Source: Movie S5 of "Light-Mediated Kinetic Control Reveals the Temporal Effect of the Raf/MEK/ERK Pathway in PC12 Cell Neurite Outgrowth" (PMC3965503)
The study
The authors build a blue-light-gated protein pair to switch Raf/MEK/ERK signalling on and off without growth factors. CIBN is anchored at the plasma membrane (CIBN-CaaX); its partner CRY2PHR is fused to mCherry and Raf1. The two bind in blue light and separate in the dark.

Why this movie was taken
It is part of the tests of kinetic control. An NIH 3T3 mouse fibroblast, transfected with CIBN-CaaX, CRY2PHR-mCherry-Raf1 and ERK2-GFP and serum-starved for 24 h, is put through repeated light and dark periods. Single panel: green is ERK2-GFP, showing where ERK is in the cell; the mCherry channel is not shown. The label gives the cycle number (Cycle 1 in the first frame, Cycle 3 in the last). Widefield epifluorescence, 100x objective; blue pulses (about 472 nm, 100 ms, every 30 s) both stimulate and image. Dark periods are 30 min; they are probably not filmed, so time may jump between cycles (unsure). No clock is visible in the first and last frames. Scale bar 10 µm.

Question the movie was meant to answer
How is ERK2-GFP distributed in the same cell during each light cycle, and how do the cycles compare?

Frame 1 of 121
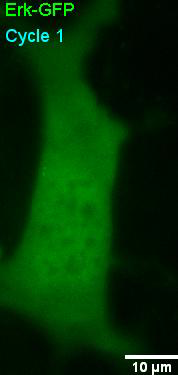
This serum-starved fibroblast carries a Raf/MEK/ERK cascade whose input has been handed to light. Normally growth factors activate Ras, which brings Raf1 to the plasma membrane; Raf1 phosphorylates MEK, and MEK phosphorylates ERK. Here blue light makes CRY2PHR-mCherry-Raf1 bind membrane-anchored CIBN-CaaX, bypassing receptors, and darkness should let it fall back into the cytosol. In resting cells, MEK helps hold ERK in the cytoplasm; phosphorylated ERK is released and accumulates in the nucleus within minutes. Repeated light and dark periods test whether ERK2 can enter, leave and enter again in the same cell.

At the start of Cycle 1, ERK2-GFP fills the cytoplasm and the nucleus at similar levels, so the nucleus has no clear outline. It probably occupies the broad middle of the cell, where several dark patches suggest nucleoli or dense chromatin that exclude ERK2. The slightly stronger signal there may just reflect cell thickness, which widefield imaging adds up. Substantial nuclear ERK2 before prolonged stimulation probably means that overexpressed ERK2-GFP exceeds the available cytoplasmic anchors, though some basal Raf activity is possible. Because the imaging light is also the stimulus, this is close to the baseline: translocation has had little time to develop.

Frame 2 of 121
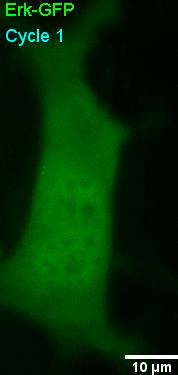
ERK2 may be just beginning to shift from cytoplasm to nucleus, although one frame step is too little to establish it. The cytoplasm beyond the nucleus has dimmed slightly, while the patch-filled central region has held its signal better, so the presumed nucleus stands out a little more. Bleaching alone should lower both compartments by a similar fraction. A small focus change could contribute, however, because the ERK2-poor patches also look crisper.

If frames follow the 30 s pulses, such an early change is plausible. In other work, CRY2 binds CIBN within seconds of blue light, so Raf1 could already be at the membrane, though its channel is not shown. MEK and ERK phosphorylation must follow, and nuclear accumulation usually builds over minutes. Most ERK2 has therefore probably not yet responded, and a sustained rise in nuclear relative to cytoplasmic ERK2 would be needed to confirm translocation.

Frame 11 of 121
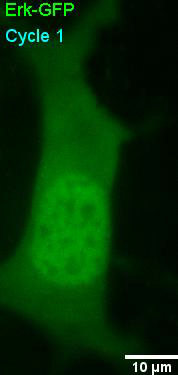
ERK2 is now moving from cytoplasm to nucleus, confirming the shift only suspected at frame 2. The nucleus has become a sharply outlined oval, brightening as the cytoplasm dims. Bleaching would dim both, and a focus change alone would not readily produce such a steady, opposite trend.

ERK2 builds up gradually over these nine steps, about 4.5 minutes if frames follow the 30 s pulses. In other work, membrane-recruited Raf1 activates MEK, which phosphorylates ERK and releases it; ERK then crosses the nuclear pores and is partly retained inside. That sequence probably operates here, although neither Raf1 nor phosphorylation is shown. The cytoplasm dims broadly rather than only beside the nucleus, suggesting that ERK2 diffuses through it faster than it enters the nucleus.

The dark patches keep their places as surrounding nucleoplasm brightens, supporting nucleoli or the dense chromocentres typical of mouse nuclei. Considerable ERK2 remains cytoplasmic, so the redistribution is partial.

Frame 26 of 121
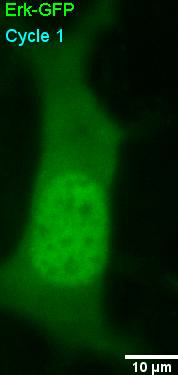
ERK2 continues to accumulate in the nucleus, but the redistribution slows and reaches a plateau. The nuclear signal climbs from about 1.65 to 1.8 times that of the nearby cytoplasm by roughly frame 16 and then stays there. The nucleus still brightens a little until about frames 19 to 21, but the cytoplasm brightens with it, so that step is not further import. If frames follow the 30 s pulses, most of the shift was complete within about 8 minutes of the first light.

A plateau under continued pulses probably means that ERK2 entry and exit have come into balance, rather than that traffic has stopped. In FGF-stimulated NIH 3T3 cells, ERK2-GFP keeps exchanging across the nuclear envelope with a time constant near 84 s even at its plateau, and nuclear phosphatases dephosphorylate it (PMC2585810). MEK activity or nuclear binding sites could also be limiting.

Plenty of ERK2 still remains in the cytoplasm, probably including unphosphorylated molecules and others passing through. The signal does not fall back, so this movie shows no clear adaptation while the light pulses continue.

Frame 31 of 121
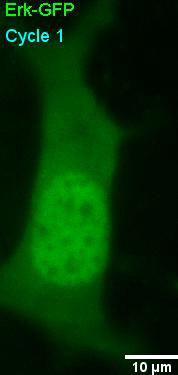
ERK2 holds its plateau: the nucleus stays about 1.8 times brighter in ERK2-GFP than the nearby cytoplasm, and any difference from frame 26 is no larger than the flicker between neighbouring frames. If frames follow the 30 s pulses, the cell is about 15 minutes into Cycle 1 and ERK2 has been near this level for roughly 7 minutes, which strengthens the idea of balanced entry and exit.

Holding that balance probably requires continued Raf1 input, because phosphatases would otherwise return ERK to its unphosphorylated state. In another cell of this study, Raf1 stays at the membrane for minutes after the light goes off, so a brief pulse every 30 s should keep much of it there between pulses.

Slow export alone is an unlikely way to keep the nucleus filled this long. In NIH 3T3 cells, ERK2-GFP exchanges across the nuclear envelope and is dephosphorylated with time constants of one to three minutes (PMC2585810). In this study's EGF movie, imaged with the same blue pulses, nuclear ERK2 falls from its peak to baseline in about 6 minutes.

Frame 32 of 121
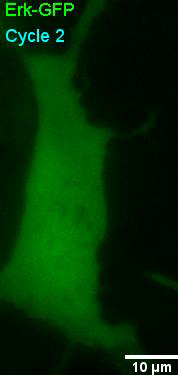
ERK2 has left its nuclear store and spread back through the cell during the unfilmed dark period, nominally 30 minutes. As Cycle 2 opens, the nucleus has lost its outline and only a few faint ERK2-poor patches mark it. Nuclear signal drops from about 1.8 to 1.2 times that of the nearby cytoplasm, close to the level at the start of Cycle 1. The nucleus dims while the cytoplasm around it brightens, so bleaching alone cannot explain the change. The focal plane probably sits lower, since the cell edges look crisper, but blur redistributes too little signal to produce such a fall.

In the dark, CRY2PHR-Raf1 probably released CIBN, MEK activity fell, and phosphatases dephosphorylated ERK2, letting it exit and rebind cytoplasmic anchors. Raf1's release was not filmed here; in another cell of this study it returns to the cytosol over several minutes of darkness. Adaptation unrelated to darkness is less likely, because in this study's constant-pulse movie nuclear enrichment lasts for an hour.

The cell also remodelled its margins: the broad arm beyond the nucleus now ends in a concave edge with one thin process. The side process was already there as a blurred streak, so its sharper look is largely focus. Whether ERK contributed is unknown.

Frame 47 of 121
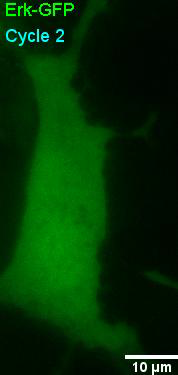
ERK2 has not clearly re-entered the nucleus, although the cell is well into its second light period. ERK2-GFP stays spread through nucleus and cytoplasm, and no nuclear outline emerges. Nuclear signal stays at about 1.2 times the nearby cytoplasm for the first ten or so frames and has only just begun to creep upward. The ERK2-poor patches soften slightly rather than sharpen against filling nucleoplasm.

If frames follow the 30 s pulses, this is about 7.5 minutes; in Cycle 1 the nucleus was sharply outlined by about 5 and nearly full by now. The second response is therefore truly delayed. A focal plane below the nucleus can soften its border but cannot hide enrichment of the Cycle 1 size, and the cell edges are as sharp as they were then.

The delay could reflect memory of the first activation: in other work, ERK feeds back to inhibit Raf (PMC9189677) and induces phosphatases that dephosphorylate ERK. Neither is shown here. Raf1 might also be recruited more slowly, or the first cycle might have had a head start if the cell was lit while being found. Later frames must show whether ERK2 can re-enter.

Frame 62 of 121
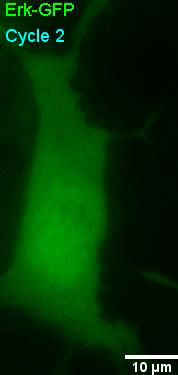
ERK2 is now re-entering the nucleus, later than in Cycle 1. ERK2-GFP concentrates gradually in the central cell body, most clearly from about frame 55, while the arm and lower margin dim. Nuclear signal rises from about 1.2 to 1.5 times the nearby cytoplasm. Bleaching cannot brighten the centre, so this opposite trend favours redistribution. The bright zone probably includes the nucleus, but its border stays diffuse and the ERK2-poor patches remain faint, because focus is drifting and the thin processes also blur.

If frames follow the 30 s pulses, this is about 15 minutes into the second light period. ERK2 can respond again, which makes complete loss of Raf1 recruitment unlikely. After a lag of roughly 9 minutes, ERK2 loads the nucleus at a pace not far below that of Cycle 1, so most of the difference lies in the wait rather than in import itself. That points to a step upstream of the nuclear pores, such as Raf1 recruitment, MEK activation or phosphatases left from the first activation, though none of these is shown. Growing defocus blurs the border but removes little of the nuclear-to-cytoplasmic difference.

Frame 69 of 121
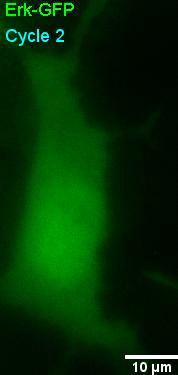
ERK2 continues to move into the nucleus, but by a smaller amount at each step. Nuclear signal climbs from about 1.5 to 1.6 times the nearby cytoplasm and hardly changes over the last three frames. The gain comes mostly from dimming of the arm and lower margin, with a slight brightening of the central cell body, and the bright zone now stands out as a rough oval. Defocus is increasing, as the cell edges and thin processes blur. Blur should spread the signal rather than concentrate it, so redistribution remains the better reading. The ERK2-poor patches fade with the same blur, so they cannot show how full the nucleus is.

If frames follow the 30 s pulses, this is about 18 minutes into Cycle 2, already longer than the light period shown for Cycle 1, where ERK2 had levelled off by about 8. The slowing gain probably means that import and export are approaching balance under continued Raf1 input. Residual phosphatase or feedback activity could explain why balance comes later this time.

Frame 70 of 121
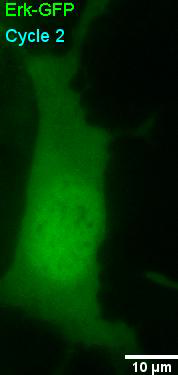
ERK2 probably did not move much in this single step. What changes is that the cell snaps back into focus, with its margins, thin processes and ERK2-poor patches all sharpening at once, far faster than the minutes-long traffic seen in Cycle 1. The whole field also dims briefly, as it did when filming resumed at frame 32, so imaging may have paused for refocusing and the elapsed time here is uncertain.

The sharper view shows where ERK2 already was. The patches, probably nucleoli or chromocentres, lie inside the bright oval, so that zone is the nucleus and not just thick cytoplasm. ERK2-GFP is about 1.65 times richer there than in nearby cytoplasm, only slightly more than in the blurred frame before. This confirms the re-entry seen at frames 62 and 69: light-driven Raf1 input can probably load the nucleus a second time after dark.

The refocusing is also a natural test of the delay. Even the worst blur hid only a small part of the enrichment, so the near-absence of enrichment around frame 47 was real. The nuclear border still looks softer than in Cycle 1, and much ERK2 remains cytoplasmic, so the second response may be somewhat weaker.

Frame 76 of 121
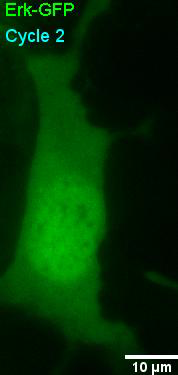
ERK2 has essentially reached its second plateau, and the cell shows a clear nuclear oval again. The nucleoplasm brightens over these six steps, mostly in the first three or four, but the arm and the cytoplasm brighten as well, so most of that rise is recovery of the whole signal after the refocusing and not new import. Nuclear ERK2 goes only from about 1.65 to 1.7 times the nearby cytoplasm, and relative to the arm it does not change. The ERK2-poor patches keep their places and become slightly crisper, as the nuclear plane comes into better focus.

If frames follow the 30 s pulses, this is about 22 minutes into Cycle 2. A steady nuclear pool this late fits membrane-held Raf1 still driving MEK, with import and export nearly balanced, though neither activity is shown. The plateau is a little below the roughly 1.8 of Cycle 1, so the second loading came later and ended slightly weaker, although a small difference in focal plane could account for the weaker end level.

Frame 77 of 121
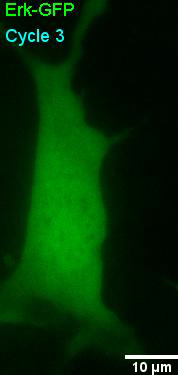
ERK2 has left the nucleus a second time and spread back into the cytoplasm during the dark gap before Cycle 3. The nuclear oval has lost its border, and its signal falls from about 1.7 to 1.3 times that of the nearby cytoplasm. Most of this comes from the arm and the cytoplasm around the nucleus brightening strongly, with little absolute dimming of the nucleus. The cell as a whole is brighter and its arm narrower, so it has probably drawn in and thickened there. Thickening may add to the cytoplasmic gain, but the levelling of nucleus and cytoplasm still needs redistribution. The centre remains slightly brighter than at the start of Cycle 2, from cell thickness or some remaining nuclear ERK2.

Darkness probably released Raf1 from the membrane, leaving phosphatases to dephosphorylate ERK2 and cytoplasmic MEK to hold it again. Nuclear ERK2 was steady at the end of both light periods and dispersed after each gap, which argues against adaptation. This movie has no constant-light control, but in the study's constant-pulse movie nuclear ERK2 stays high for an hour.

The fibroblast also reshaped its margins: its upper edge now curves inward between two processes, and the lower edge has thinned or retracted. The movie cannot tie this to ERK.

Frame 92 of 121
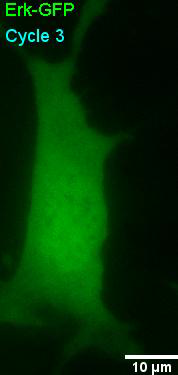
ERK2 is only beginning to enter the nucleus for a third time. Nuclear signal stays at about 1.33 to 1.36 times the nearby cytoplasm for the first ten frames and reaches 1.4 only now. From about frame 90 the arm and the cytoplasm around the nucleus dim while the nucleus holds its signal or gains slightly, so its upper border begins to emerge as a soft arch. A slight dimming at about frame 84 affects nucleus and cytoplasm alike and is not traffic. Bleaching should lower both compartments by a similar fraction, so redistribution is the better reading.

If frames follow the 30 s pulses, this is about 7.5 minutes into Cycle 3. The nucleus is less distinct than in Cycle 1 at 5 minutes. It looks clearer than in Cycle 2 at this same stage mainly because it started brighter; the gain since the light came on is small both times. A lag of several minutes has therefore returned, this time with the cell well in focus, so the Cycle 2 delay was not an artefact. The lag is shorter than in Cycle 2, which argues against feedback or phosphatases building up progressively. Raf1 recruitment probably still works after two dark periods, though its channel is not shown.

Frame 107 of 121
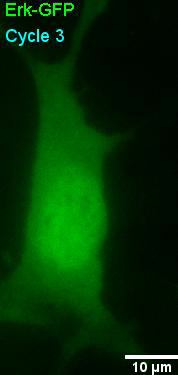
ERK2 has now clearly loaded the nucleus a third time, confirming the modest entry seen at frame 92. The nucleoplasm brightens gradually while the arm and the cytoplasm below the nucleus dim, so the nucleus emerges as an oval reaching close to one side of the cell. Nuclear signal rises from about 1.4 to 1.67 times the nearby cytoplasm, most of it by about frame 102, and later changes are small. The ERK2-poor patches keep their places, and the slight blur at the cell edge would not concentrate signal in the nucleus.

If frames follow the 30 s pulses, this is about 15 minutes into Cycle 3. ERK2 is nearing a balance of entry and exit. Half of the gain was reached at about 10 minutes, compared with about 4 in Cycle 1 and 14 to 15 in Cycle 2. Enough Raf1, MEK and ERK2 therefore probably remain responsive after two light-dark rounds. Residual phosphatase or feedback activity could explain the wait, but the shorter wait than in Cycle 2 does not fit a steady build-up. Substantial ERK2 again stays cytoplasmic, so the response remains partial.

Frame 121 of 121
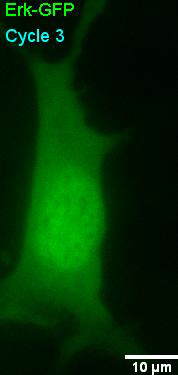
ERK2 holds its third nuclear plateau to the end of the light period, at about 1.7 times the nearby cytoplasm, with no lasting further gain. The nucleus keeps nearly the same brightness while its border and ERK2-poor patches grow crisper from about frame 109. The cell edge also sharpens slightly, so better focus explains much of the clearer oval.

If frames follow the 30 s pulses, this is about 22 minutes into Cycle 3. A steady nuclear pool under continued pulses again fits balanced ERK2 entry and exit, probably sustained by membrane-held Raf1 acting through MEK.

Across the movie, the same fibroblast loaded its nucleus in all three light periods and began both later ones with ERK2 dispersed. Each nuclear load was partial, and the final one equals the end of Cycle 2, just below the roughly 1.8 of Cycle 1, so the response shows no progressive fatigue in size. Its timing differs more: ERK2 began to move almost at once in Cycle 1, after roughly 9 minutes in Cycle 2 and after roughly 6 in Cycle 3. Focus drift is too weak to create those lags. Dark-phase export itself was not filmed.

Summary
In this starved fibroblast, blue light should bring CRY2PHR-mCherry-Raf1 to CIBN-CaaX at the membrane, driving MEK to phosphorylate ERK2 without growth factors. The movie shows only the last step, ERK2-GFP location. Times assume 30 s per frame, the interval on the clocks of this study's movies from the same microscope.

ERK2 began spread through nucleus and cytoplasm. In Cycle 1 (frames 1–31, 15 minutes) it entered the nucleus almost at once, clearly by 5 minutes, and levelled off by about 8 at roughly 1.8 times the nearby cytoplasm. After the first unfilmed dark gap it was dispersed again (frame 32). In Cycle 2 (frames 32–76, 22 minutes) it hardly moved for about 9 minutes, then loaded the nucleus and levelled near 1.7. It was again largely dispersed at frame 77. In Cycle 3 (frames 77–121, 22 minutes) it waited about 6 minutes, was loaded by about 15 and held near 1.7. The plateaus probably reflect balanced entry and exit under continuing Raf1 input; much ERK2 always stayed cytoplasmic.

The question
The movie clearly shows that ERK2 repeats the same redistribution in one cell: dispersed at the start of each light period (frames 1, 32, 77) and nuclear-enriched at its end (frames 31, 76, 121). Nucleus and cytoplasm shift relative to each other, which excludes bleaching as the cause.

The cycles end at similar levels but differ in timing. Half of the rise takes about 4 minutes in Cycle 1, 14 to 15 in Cycle 2 and 10 in Cycle 3. Most of the difference is a lag before ERK2 moves. Focus drift does not explain it: blur barely changes the nuclear-to-cytoplasmic ratio, and Cycle 3 lags while sharp. The end levels are less secure, since cell shape and focal plane change between cycles, and a probable pause for refocusing at frame 70 makes late Cycle 2 times approximate.

Export in darkness was not filmed, and this movie has no constant-light or Raf1-free control. Two other movies of the study help: under constant pulses nuclear ERK2 lasts an hour, while after EGF in cells without the Raf1 construct, under the same blue pulses, it returns to baseline by about 15 minutes. Light dependence is therefore well supported, though not proved in this cell.

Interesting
1. ERK2 waits several minutes before entering the nucleus in Cycles 2 and 3 but not in Cycle 1. Phosphatases or feedback on Raf left from earlier activation could cause this, though Cycle 3 is faster than Cycle 2. Alternatively, Cycle 1 may have had a head start from light used to find the cell: another cell of the study, under its first pulses, also waits about 4 minutes. The lag is clear; the cause is a guess. Test by varying the dark interval, finding cells without blue light, imaging Raf1 recruitment, and blocking new protein synthesis.

2. Nuclear ERK2 does not fall during any filmed light period, despite expected negative feedback. Slow export is an unlikely reason, because ERK2-GFP exchanges across the nuclear envelope within minutes in NIH 3T3 cells (PMC2585810). Raf1 recruitment may bypass feedback acting above Raf. Confidence is good for persistence, low for cause. Test with an ERK activity reporter spectrally separate from blue light, adding a MEK inhibitor at the plateau.

3. The fibroblast reshapes its margins, mainly between cycles: its upper edge becomes concave between processes and its lower margin thins. Some of the apparent new fine processes only came into focus. ERK can promote protrusion and adhesion turnover, but ordinary motility or blue-light stress could explain it. The shape change is clear; the ERK link is a guess. Test with Raf1-free and dark controls, and MEK inhibition.

